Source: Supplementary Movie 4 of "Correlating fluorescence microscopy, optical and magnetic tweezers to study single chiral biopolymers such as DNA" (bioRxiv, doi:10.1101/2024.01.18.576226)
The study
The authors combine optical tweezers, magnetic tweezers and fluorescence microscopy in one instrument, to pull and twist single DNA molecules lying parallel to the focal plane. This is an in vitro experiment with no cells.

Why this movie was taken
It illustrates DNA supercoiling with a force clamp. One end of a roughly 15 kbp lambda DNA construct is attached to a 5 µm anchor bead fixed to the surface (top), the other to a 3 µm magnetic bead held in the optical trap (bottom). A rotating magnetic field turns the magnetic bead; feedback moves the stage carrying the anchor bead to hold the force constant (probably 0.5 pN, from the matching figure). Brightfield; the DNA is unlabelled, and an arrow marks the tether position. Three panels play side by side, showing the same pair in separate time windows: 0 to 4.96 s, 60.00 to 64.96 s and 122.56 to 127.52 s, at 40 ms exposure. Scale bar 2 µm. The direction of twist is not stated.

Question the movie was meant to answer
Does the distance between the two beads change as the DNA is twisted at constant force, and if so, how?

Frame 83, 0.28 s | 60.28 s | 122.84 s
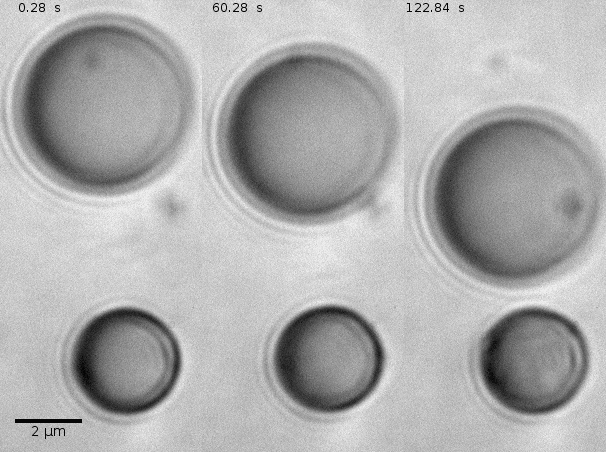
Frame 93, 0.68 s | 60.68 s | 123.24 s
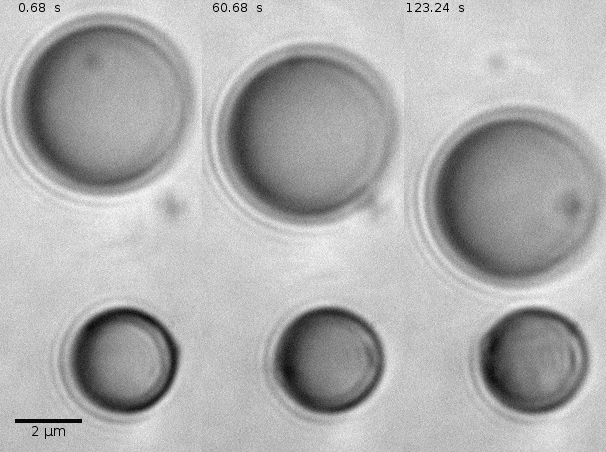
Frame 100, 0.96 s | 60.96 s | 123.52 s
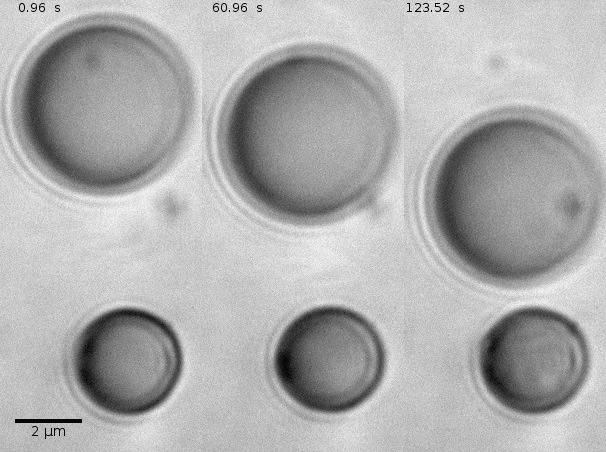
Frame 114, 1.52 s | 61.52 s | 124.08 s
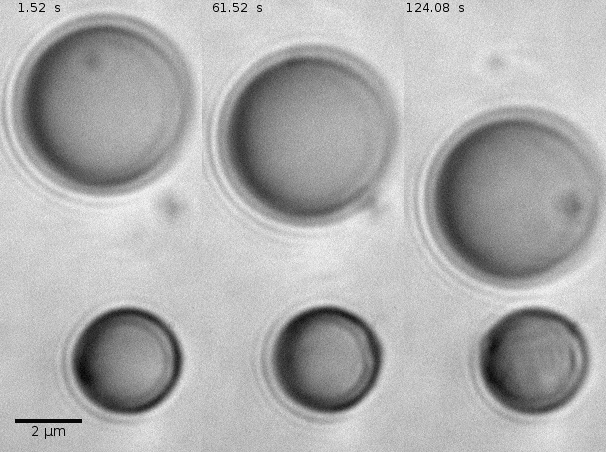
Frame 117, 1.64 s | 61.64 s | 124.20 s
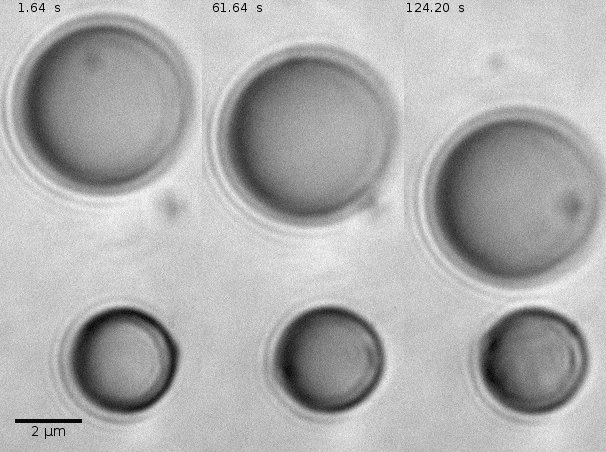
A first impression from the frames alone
The small loss per cycle has two self-consistent explanations, and the tether length before twisting favours incomplete twist transfer. Seen: no measurable shortening in window 1, and an even 39 nm/s (about 19 nm per cycle) in window 2. The gap falls from about 3.7 to 2.9 µm between the two window starts. Inference: extrapolating 39 nm/s backwards puts the onset near 40 s, after roughly 80 bead cycles. (a) If about a third of the cycling reaches the helix, buckling came after about 30 net turns, or about 2% of 1,400 helical turns, which is plausible near 0.5 pN. (b) If every cycle is a stored turn, buckling came after about 80 turns, or 5 to 6%, and 19 nm per turn is the true slope. Both values then point to a force of a few pN. So the summary's argument that full transfer would have collapsed the tether holds only at the assumed 0.5 pN. The starting gap of about 3.7 µm is too short for a 5 µm molecule at a few pN, unless it is attached far from the bead poles, so (a) is favoured but not proven.

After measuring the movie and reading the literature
Slow shortening of twisted DNA: onset wrongly extrapolated
In one twisted DNA tether the small, steady shortening is real, but the paper's own length-versus-twist curve shows that fast shortening did not start where the reader extrapolated it, and it weakens both of the explanations offered.

A DNA molecule held at constant force shortens gently when first twisted, then quickly once it buckles into plectonemes. The reader asked whether every bead turn reaches the helix. The evidence is one tether, seen in three 5 s windows. No turn count, force log or untwisted-length curve for it is available, and the movie cannot tell full turning from rocking.

The rates hold. The anchor bead barely moves in window 1 (3 nm/s) and approaches at 38-39 nm/s in window 2, the same in three tracked sub-regions, while the magnetic bead's image repeats at 2.09 Hz: about 18.5 nm per cycle. The gap falls by 0.91 um between those windows. In window 3 the bead no longer turns and the anchor creeps at 10 falling to 5 nm/s, so most of the motion in window 2 goes with rotation.

The extrapolated onset does not hold. Fig. 3c (n = 1 tether) declines from the first turns, bends at sigma 0.11-0.14, then falls steeply. Its 60 s point equals 125 cycles at the measured rate, so each cycle is counted as a turn and the bend comes after 150-190 cycles, not about 80. The clocks also disagree: at '60 s' the figure shows 0.50 um of travel, the movie 0.91 um. The second window probably belongs 11-15 s later. One result speaks against placing it at the shoulder: the speed there should rise, yet it stays constant or falls slightly.

Explanation (b), full storage at a few pN, is very unlikely. The tether is labelled 0.5 pN, the clamp is stated to hold within 0.1 pN, and 76 unbuckled turns would need about 38 pN nm, beyond the 35 pN nm at which DNA changes form. The clamp figure itself is for 1 pN and shows a slight upward drift at high twist.

Explanation (a), lost twist, also fits poorly. Slip only releases twist, so untwisting should restore length faster and overshoot. The plotted return is as shallow, 24 against 27 nm per cycle, and ends at full length at zero. This is inference from an eye-read, drift-corrected figure. The neat 'one third' rests on the extrapolated onset; the full curve needs a factor of 5-6 for onset but about 2 for slope.

A modest anomaly remains, cause untested: this curve bends too late and falls too gently for one molecule at 0.5 pN, and bends later than the 1.1 pN curve. Two braided tethers are a minority possibility: the starting extension suits half the set force, but double tethers are stated at 5% and the sharp tip of widely spaced braids is absent.

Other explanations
(a) Incomplete twist transfer by slip, the reader's favourite: 0.15 as main cause. For: bend later, and slope lower, than a published 53 nm/turn (PMC9802373, different buffer and length). Against (inference): slip only releases twist, so it should make the return steeper and the DNA pass through relaxed early and buckle the other way. The return is as shallow (24 nm/cycle) and reaches full extension at sigma 0. A single fraction also fails: onset would need a factor of 5-6 (about 30 turns expected, inference), slope only about 2. Caveat: curve sections were aligned by drift correction.
(b) Every cycle stored at a few pN: 0.02. Methods give a clamp with +-0.1 pN constancy; the figure labels this tether 0.5 pN; the trap lost a bead at 2.2 pN. Storing 76 turns unbuckled needs about 38 pN nm (2 pi C n/L, C = 410 pN nm^2), above the 35 pN nm B-to-P change seen at 6.5 pN. This tether's own force log is not shown.
(c) Two tethers braiding: 0.10. For: symmetric, reversible hat; late bend; starting extension 0.70 is the worm-like-chain value for 0.25 pN, half the set force (0.79 expected at 0.5 pN); braids are about 5 times softer in twist. Against: double-tether rate 5%; 9% shortening after 150 wraps implies a 1.6 nm radius, tight for a loose braid; widely spaced braids buckle early and show a sharp tip near zero, not seen here.
(d) Drift: 0.05 as main cause; the rotation-off creep is at most about a quarter of window 2's speed.
(e) Off-pole attachment: explains the short starting extension, not the late bend.

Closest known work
Nearest: PMC10980717 (opened by passages), the published version of this paper, with the same tether and curve. What is left as new is only the inconsistency between movie clock, figure and single-molecule expectation.
PMC5449586 (opened): same kind of extension-turn measurement with torque; buckling point, slope and torque vary with force; C_eff about 45 nm at 0.2 pN; B-to-P near 35 pN nm. Different construct and instrument.
PMC9802373 (opened by passages): 7.9 kbp DNA, gentle then linear fall; 53 +- 2 nm per turn in its enzyme buffer; force not given in the passage read.
PMC7154992 (opened by passages): benchmark extension-turn data, 0.2-6.5 pN, 100-150 mM salt.
PMC11482784 (opened): braids of two DNAs, symmetric hat with gradual then sharp shortening; engineered and torque-measured, unlike here.
PMC6187538: abstract only.

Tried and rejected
Phase correlation failed in this library version; replaced by gradient registration that recovered a known shift (1.30 of 1.30 px) and agreed across three sub-regions. Circle fits to the defocused anchor edge vary (radius 84-89 px), so registration was used for displacements. Debris check worked in window 1, not in window 3 (halo in the box). Spots seen on the anchor bead stay at fixed camera positions, so cannot test its rotation. The cycle montage could not tell turning from rocking. Figure values are eye-read. Movie 7 was viewed but has too few turns to give a braid slope.

